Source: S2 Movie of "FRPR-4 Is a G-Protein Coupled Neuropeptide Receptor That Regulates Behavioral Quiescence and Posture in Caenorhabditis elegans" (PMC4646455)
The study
The authors test what the G-protein coupled receptor FRPR-4, a relative of the Drosophila FMRFamide receptor, does in worm behaviour. They use cell-culture assays with neuropeptides, worms with reduced frpr-4 function, and worms carrying extra copies of the gene, and they score movement, feeding and body posture.

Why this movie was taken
It is part of the description of frpr-4 over-expressing adults, and looks at their behaviour with and without mechanical stimulation. It shows two first-day adults of strain NQ480, which carries an integrated multi-copy frpr-4 array; the label reads "frpr-4 over expression". There is no wild-type animal for comparison. The dish is tapped twice during the recording; the tap times are not given. Single greyscale view, with no fluorescence shown (the strain's Pmyo-2>mCherry marker is not imaged here). Played at real speed; no clock or scale bar. The file has 1001 frames but only about 119 distinct ones, so many repeat.

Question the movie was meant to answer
What is each worm doing before the dish is tapped, and does its behaviour change afterwards, and if so how?

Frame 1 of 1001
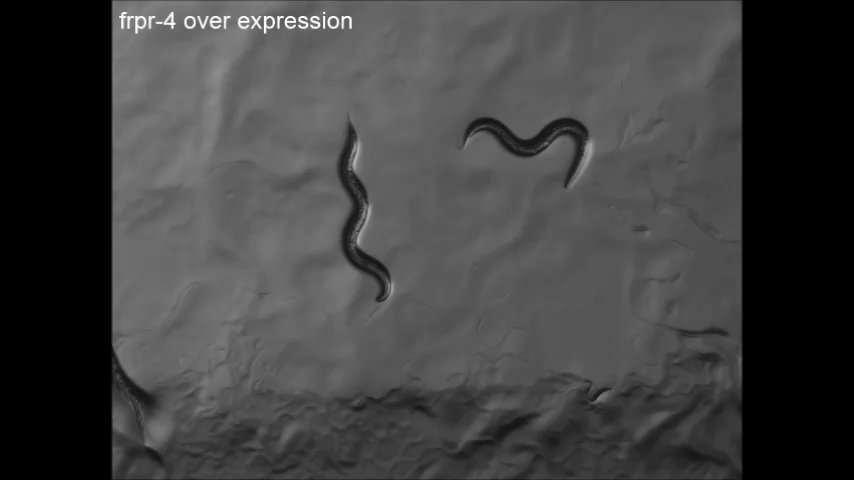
These two first-day adult worms carry extra copies of frpr-4, a G-protein coupled neuropeptide receptor, so neuropeptides may act on their circuits more strongly or in more cells than usual. A worm crawls by alternating contraction of its dorsal and ventral body-wall muscles: cholinergic motor neurons excite one side while GABAergic neurons relax the other, and the bend travels along the body. Tapping the dish normally excites the touch receptor neurons, which drive command interneurons for reversal or forward acceleration. The taps therefore test whether a worm that is not moving can still sense, respond and crawl, or whether its motor system is impaired.

Both worms now lie on the smooth agar, clear of the rough, probably bacterial, area. The left worm holds several shallow bends, with its finely tapered tail at one end and the opposite end, probably the head, hooked sharply. The right worm holds fewer, much deeper bends, so its dorsal and ventral muscles must be strongly and unequally shortened along its length, or were when it took this shape. Neither body looks limp or straight. Deep bending might reflect the extra receptor, but with no wild-type worm, and a single still that cannot separate crawling from quiescence, the coming frames must show whether either worm moves.

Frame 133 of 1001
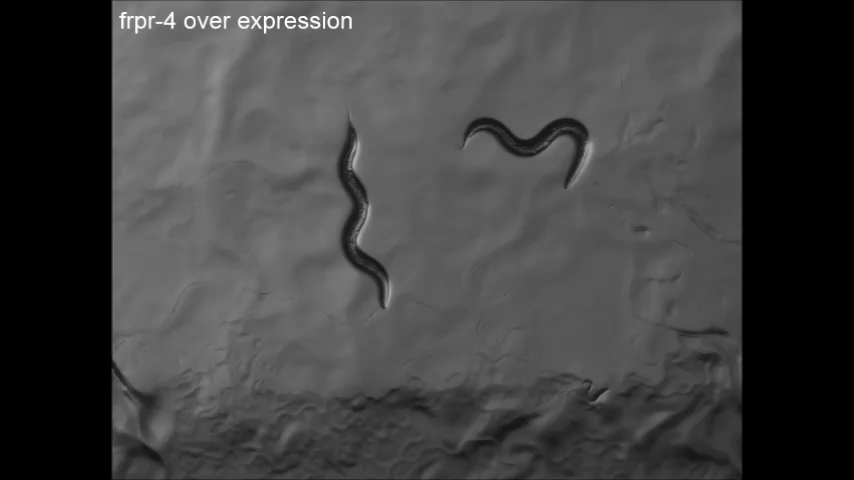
The left worm's head motor circuit is active while the rest of its body stays still. Its head straightens, hooks again and straightens once more, whereas the bends behind it and the tail tip keep their shape and place. These movements support the earlier guess about which end is the head. In C. elegans, head muscles are driven by nerve-ring motor neurons that can act separately from the ventral-cord motor neurons of the body. Here the head bends are probably not being passed backward into a crawling wave, so the worm searches without travelling.

The right worm shows no clear movement in head, body or tail and keeps its deep bends, so these are a held posture rather than a moment in a crawl. Held muscle tone, or simply stopping mid-bend, could explain it. Neither worm makes a sudden reversal or acceleration, so no tap response is apparent, and whether either can still crawl remains untested.

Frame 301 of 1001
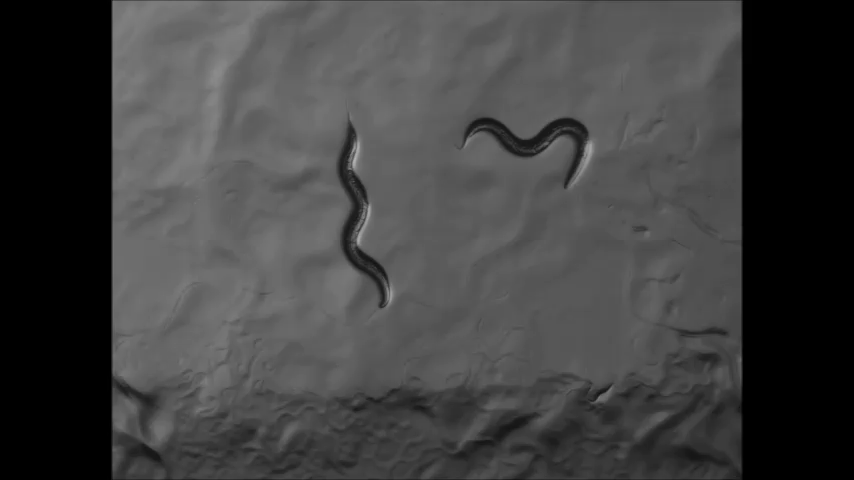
The left worm still runs its head motor circuit without engaging the body. Its head tip bends repeatedly to one side and partly straightens, ending in a small hook, while the bends behind it and the tail stay in place. Persistent head movement without a travelling wave fits the earlier idea that drive to the ventral-cord motor neurons is low or uncoupled from the head, though a spontaneous pause would look the same.

The right worm keeps its deep bends almost unchanged, so its muscles are probably holding tone or its body simply rests in that shape. Its finely tapered end is probably the tail, making the blunter end of the deepest bend its head, which shows no comparable movement.

A slender dark form at the edge of the rough area shifts and slips from view, possibly another worm of unknown genotype. Neither adult reverses or accelerates, so there is still no evident tap response, and arousability remains untested.

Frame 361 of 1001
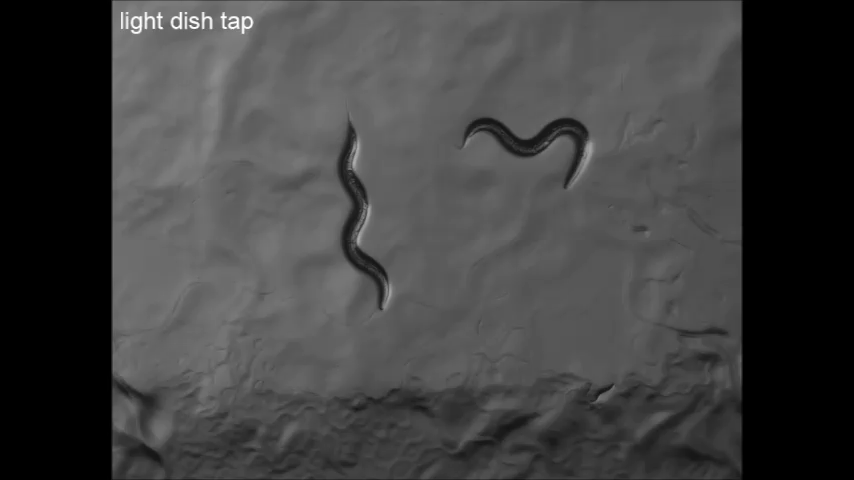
The experimenter now delivers, or is about to deliver, the first stimulus: the caption "light dish tap" has come on, and so far neither worm shows an escape response. This corrects the earlier notes. The preceding quiet stretch was probably unstimulated baseline, so the lack of a reversal there was not a failure to respond.

The left worm keeps up its head movements, straightening, hooking and straightening again, while its body and tail stay put. That repeats its pre-tap pattern, so the latest straightening cannot be read as a tap response. The right worm holds its deep bends without clear movement.

In wild-type worms, tap-excited touch receptor neurons usually trigger a reversal or acceleration within about a second. The caption may not mark the exact moment of impact, so the response could still come. If it does not, weak touch signalling, a raised arousal threshold or blocked motor output could each explain it.

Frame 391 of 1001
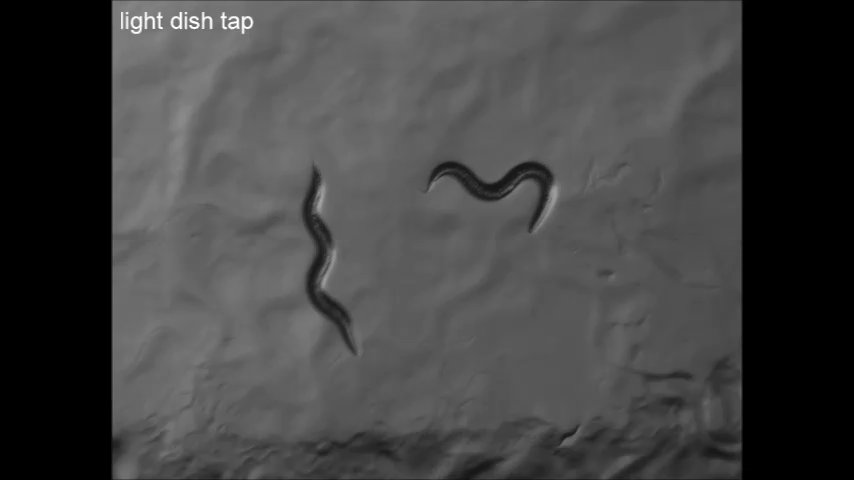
The first tap has now jolted the dish, but neither worm has yet turned it into an escape movement. Both worms shift together with the agar marks and the edge of the rough area, so they are being carried by the dish rather than crawling. The caption therefore came on before the impact, and the stillness seen under it until now was not a failure to respond.

Allowing for that shift, the right worm keeps its deep bends. The left worm keeps its body bends, and its head had already straightened before the jolt, so that straightening belongs to its ongoing head movements. Its fine tail tip is hard to make out, probably because of motion blur.

In wild-type worms, such vibration opens MEC-4-containing channels in the touch receptor neurons, which signal to the reversal and forward command interneurons. Whether these neurons fired here cannot be seen, and this may be too soon after impact for movement to show. The next moments will better test arousability.

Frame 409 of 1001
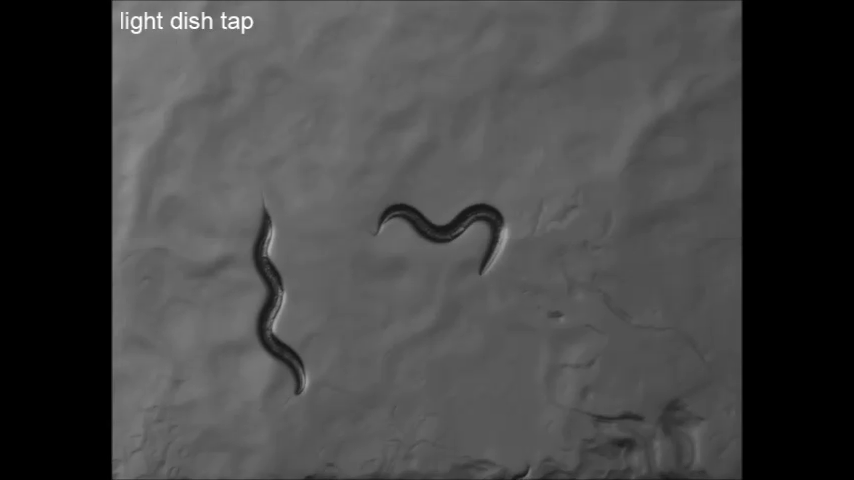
The dish's movement has now carried both worms much farther, yet neither has started to crawl. Both move together with the marks in the agar, and relative to those marks each body and tail keeps its place and bends. A reversal or acceleration would need a new wave of dorsal and ventral contraction along the body, and none appears. The ventral-cord motor circuit is therefore still not driving locomotion.

The left worm's head muscles remain active: its straight head curls into a hook as the dish shifts. Because it made the same movement before the tap, this is probably continued head searching, though a weak response to the tap cannot be excluded. It does show that the worm can still contract its head muscles, so it is not globally paralysed. The right worm holds its deep bends without independent movement.

At ordinary video rates well under a second has passed since the first jolt, so a delayed escape is still possible. The stillness cannot yet separate weak touch signalling from a block further along, at the command interneurons or motor neurons.

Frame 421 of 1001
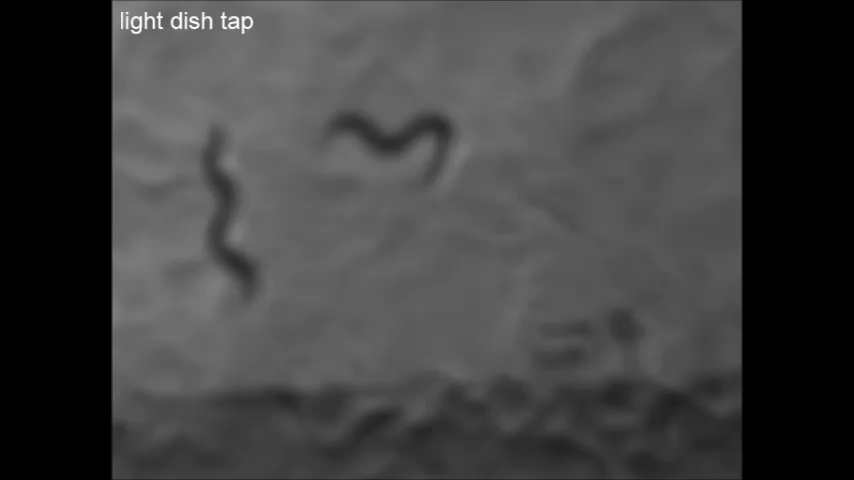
Both worms are still being carried passively by the dish, and neither has yet turned this stronger disturbance into locomotion. They shift by about the same amount as each other and as the marks and rough edge of the agar. The left worm keeps its series of shallow body bends and the right worm its deep ones, so no new contraction wave is visible along either body. A reversal or forward run would have moved a worm relative to the agar.

The dish also drops out of focus, probably because it is lifted or tilted, so small movements of the left worm's head and both tail tips cannot be judged. The displacement makes it less likely that the worms simply received no mechanical input, but it does not show that their touch receptor neurons fired. The held bends fit persistent muscle tone or a resting posture. Because the dish is still moving, a response after it settles remains possible.

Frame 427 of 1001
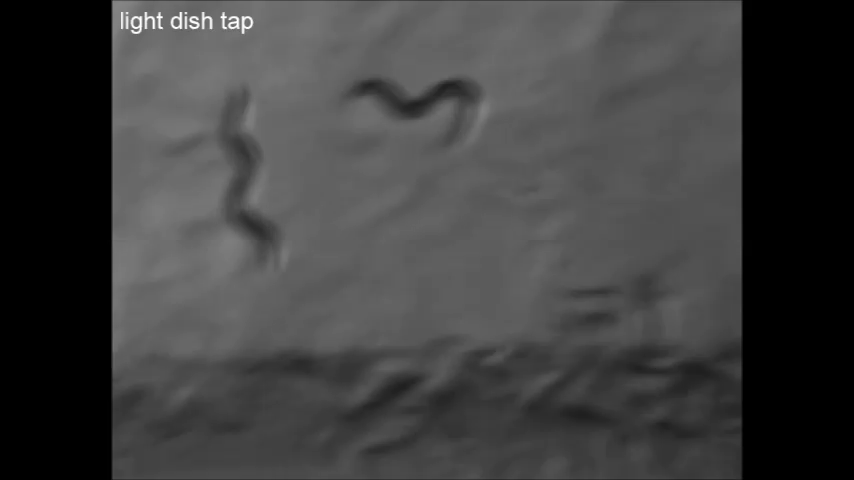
Neither worm has yet visibly crawled, and nearly all of their change of place is passive. Both travel with the agar marks and the rough edge. As far as the lost focus allows, the right worm still holds its deep bends and the left worm its shallow ones, so no new wave of dorsal and ventral contraction can be made out in either. The doubled outlines at the left worm's ends come from motion blur, so a head withdrawal or tail movement of less than a body width could be hidden there.

If the file plays at about 30 frames per second, roughly a second has passed since the dish first moved. Which of its movements was the tap itself is unclear, and the defocused ones are as likely as the first. The time since the touch receptor neurons were stimulated is therefore unknown, and a prompt response cannot yet be ruled out. Damping of the path from touch receptor neurons to motor output by extra FRPR-4 signalling would need a clear failure to move once the dish settles.

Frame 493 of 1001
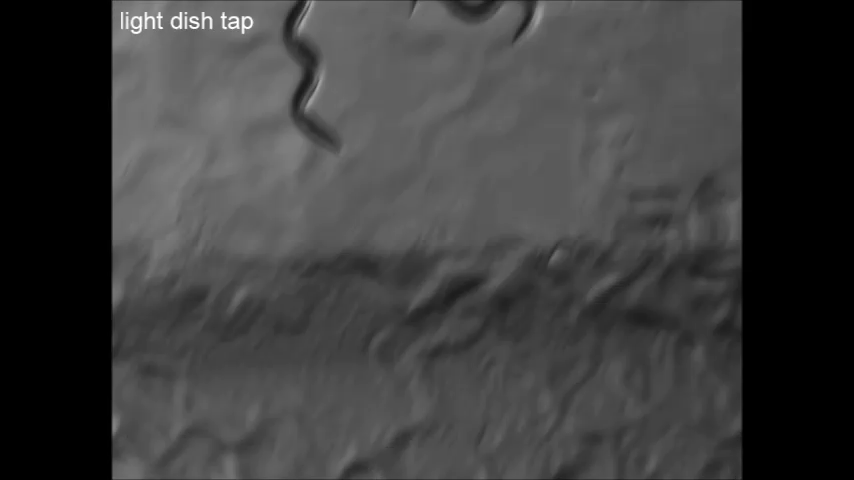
Both adults back up slightly after the light tap and then stop. When focus returns, the left worm's head is drawn back along the agar and its tail tip pushes out beyond where it lay. The slide grows for about another 0.4 s (at about 30 frames per second), reaching roughly a twentieth of its length at the tail and nearly a tenth at the head. The right worm's head is pulled in by about 7% of its length while its tail pushes out by 2 to 3%.

Each worm moves toward its own tail along its own curves, and the left one continues after the dish has stopped, so passive sliding is unlikely. A very short reversal fits: touch receptor neurons probably reached AVA-type command interneurons and A-type motor neurons, but drive lapsed before a sustained crawl. Tap normally makes worms crawl backward a brief distance (PMC3750945), so without a wild-type worm it cannot be called blunted. It does weaken a complete touch or motor block.

For the remaining second and a half the left worm's place holds and its straightened head is nearly still. The right worm keeps its deep bends and partly re-extends its head. A small, slender form at the rough edge changes shape meanwhile. The dish is now moving again, carrying both adults passively.

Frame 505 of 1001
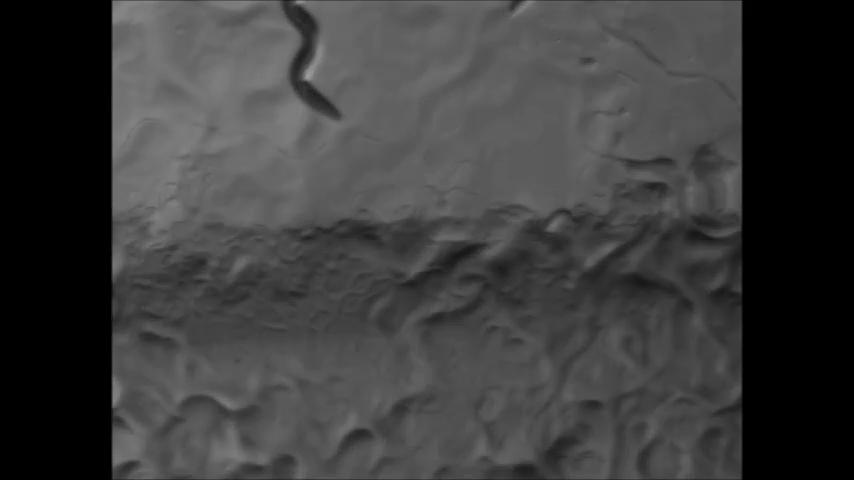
Neither adult shows an escape during this second displacement, though only the left worm can be judged well. Its head stays almost straight and keeps its distance from fine marks in the agar, while the bends in view keep their shape, so the agar is carrying it and its ventral-cord motor circuit is starting no crawling wave. The right worm is now nearly all out of view, and the visible tip cannot show whether its deep posture persists.

As focus briefly sharpens, a pale line runs along the middle of the left worm's end to its tip, possibly the pharyngeal lumen, which would support calling it the head. The later broader, darker body is probably lost focus rather than muscle contraction.

The tap caption has gone while the dish moves, so the earlier suggestion of a second tap is less secure; this may be repositioning. Head searching has paused too briefly to count as a response.

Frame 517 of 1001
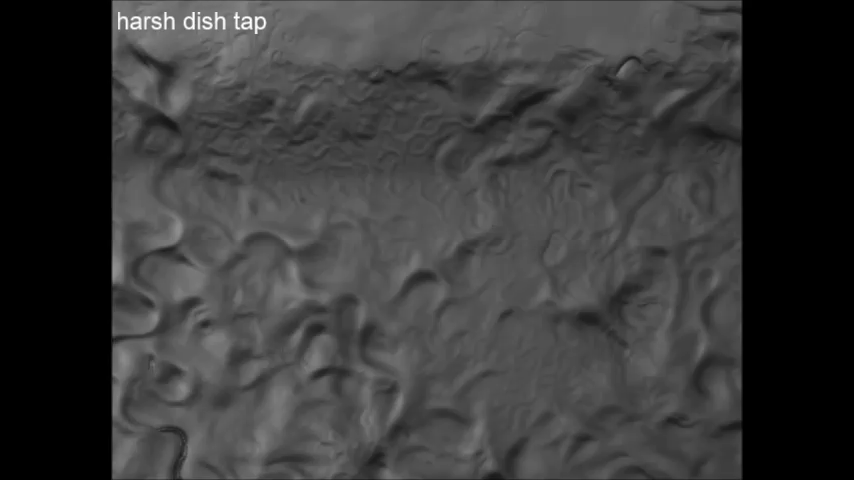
The second, stronger stimulus is now reaching the dish, but whether it arouses either adult cannot yet be judged. The "harsh dish tap" caption restores the idea of a second tap, which the last note had made less secure. As the caption comes on, the left worm still holds its body bends and nearly straight head, so it enters the stimulus without crawling. The dish then jumps out of focus and, when it sharpens, has carried both adults out of view. Their disappearance matches the shift of the lawn edge and is not an escape.

The stronger tap matters because it tests whether the response grows with the stimulus. In wild-type worms, stronger vibration generally evokes larger tap responses, and quiescent worms can usually be roused by a strong enough stimulus. If extra FRPR-4 signalling only damps arousal, the small backward slide seen after the light tap should give way to a longer crawl once the adults return to view. Another brief shift, or none, would instead suggest that drive from the command interneurons to the ventral-cord motor neurons is held down whatever the sensory input.

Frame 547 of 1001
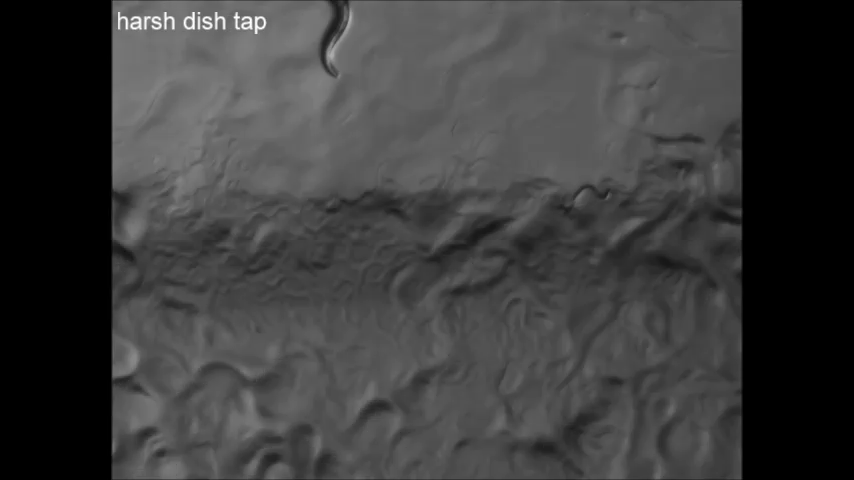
The left worm has reversed while out of view. For about 25 frames, just under a second at 30 frames per second, the dish lies still with neither adult in sight, so the start of any harsh-tap response is missed. When the dish shifts back, the left worm's head lies about a seventh of a body length tailward of where it was before the tap, measured against the agar marks. It rests on or close to the track its body had occupied. Backing along its own track means the reversal command interneurons have probably driven its A-type motor neurons within roughly the first second, farther than after the light tap.

Only the head end is visible, so whether the reversal continues cannot be judged from this one sharp view. The right worm remains out of sight.

Meanwhile the small slender form at the lawn edge lengthens from a single arch into a sinuous shape while the agar around it stays fixed. It is probably a larva of unknown genotype, passing bends along its body. It was already changing shape earlier, so this is not clearly a tap response.

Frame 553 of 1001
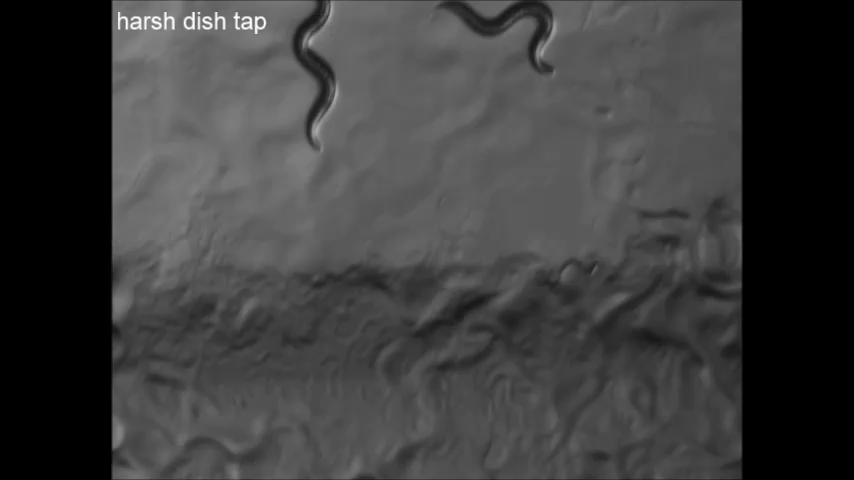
Both adults have changed place since the harsh tap, in opposite directions. The right worm comes back into view about an eighth of a body length forward along its old curves, and its head now hooks to the opposite side from before. Its deep bends resemble the earlier ones because a worm crawling on agar slides its body through the same curves. The forward command circuit has probably engaged its B-type motor neurons while it was out of sight.

The left worm's head end slips a further few hundredths of a body length tailward in this fifth of a second (at about 30 frames per second), continuing the reversal already found. Most of its movement in view is still the dish carrying it, so the crawl is slow.

The light tap produced only a brief backward shift in each worm, so these larger displacements suggest that a stronger stimulus overcomes whatever holds the body circuit quiet. Because the onset was unseen, the handling that moved the dish could have contributed, and how quickly each worm responded is unknown.

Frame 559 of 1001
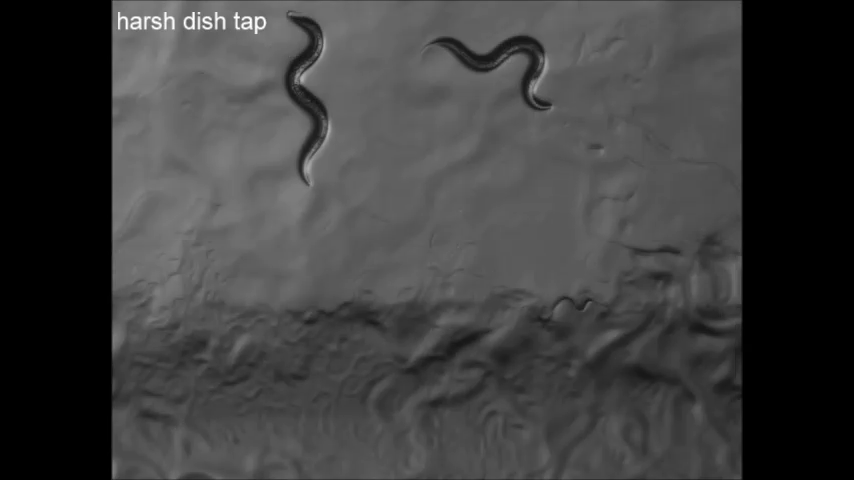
The left worm is still backing up slowly as the dish carries both adults fully back into view. Its head slips about another 2% of its length tailward against the agar marks in this fifth of a second or so. With the whole body visible, its head lies nearly a fifth of a body length back from where it was before the harsh tap. Its bends keep their shape because the body is sliding through its own curves, the normal appearance of a worm reversing on agar, so steady bends are not evidence of stillness.

The right worm hardly shifts in this short step, though it keeps the forward position it gained out of view, and its head curves slightly more. That difference is small enough to come partly from sharpening focus. The fine pale tip at its other end supports the earlier view that it is the tail.

In both animals the body motor circuit has therefore been engaged. The moments just after impact remain unseen, so latency cannot be compared with that of a normal tap response.

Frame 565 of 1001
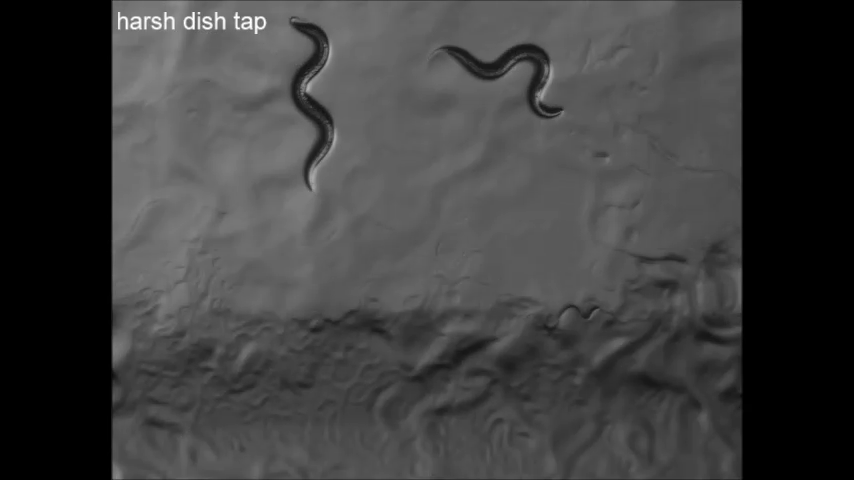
The right worm's head muscles are now clearly active. Its head tip swings outward and deepens its terminal curl, by more than the dish carries the agar marks and lawn edge. The slight extra curvature seen in the last note was therefore probably real movement rather than only sharpening focus. The deep bends behind it and the tail stay almost fixed on the agar in this step, so no contraction wave visibly passes backward yet.

The left worm's head partly loses its hook, a small change like its searching before either tap. Its head end also slips another 1 to 2% of its length tailward, so the slow reversal goes on.

Before the taps the right worm's head was still, and now its nerve-ring motor neurons and head muscles are working. Together with the forward displacement it made out of view, that argues against whole-body paralysis and fits arousal after the harsh tap. Spontaneous waking remains possible, because its onset was not seen. Neither worm shows a fast escape.

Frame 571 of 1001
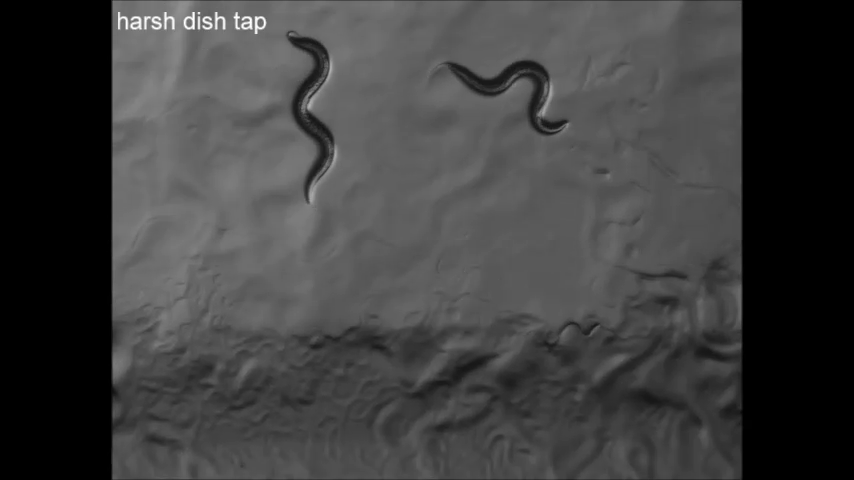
The right worm's head muscles keep contracting: its head tip again swings outward and up, deepening the terminal curl beyond what the dish's movement explains. That is now two successive steps in the same direction, which strengthens the view that this is a real, slow head bend and makes a focus artefact unlikely. The deep bends behind it stay nearly fixed on the agar marks in this step, so the bend is not yet being passed into a crawling wave.

The left worm continues its slow reversal. Its head end and tail end both shift tailward by about 2% of its length, and its head tip loses the rest of its hook. Equal movement at the two ends is what a body sliding along its own track should show, and it is hard to explain by head searching alone.

The two worms therefore differ: reversal drive is engaged in the left one, while the right one shows head bending after its earlier forward shift. The right worm's head had been quiet before the taps, so arousal is likely, although an unseen interval leaves spontaneous waking open.

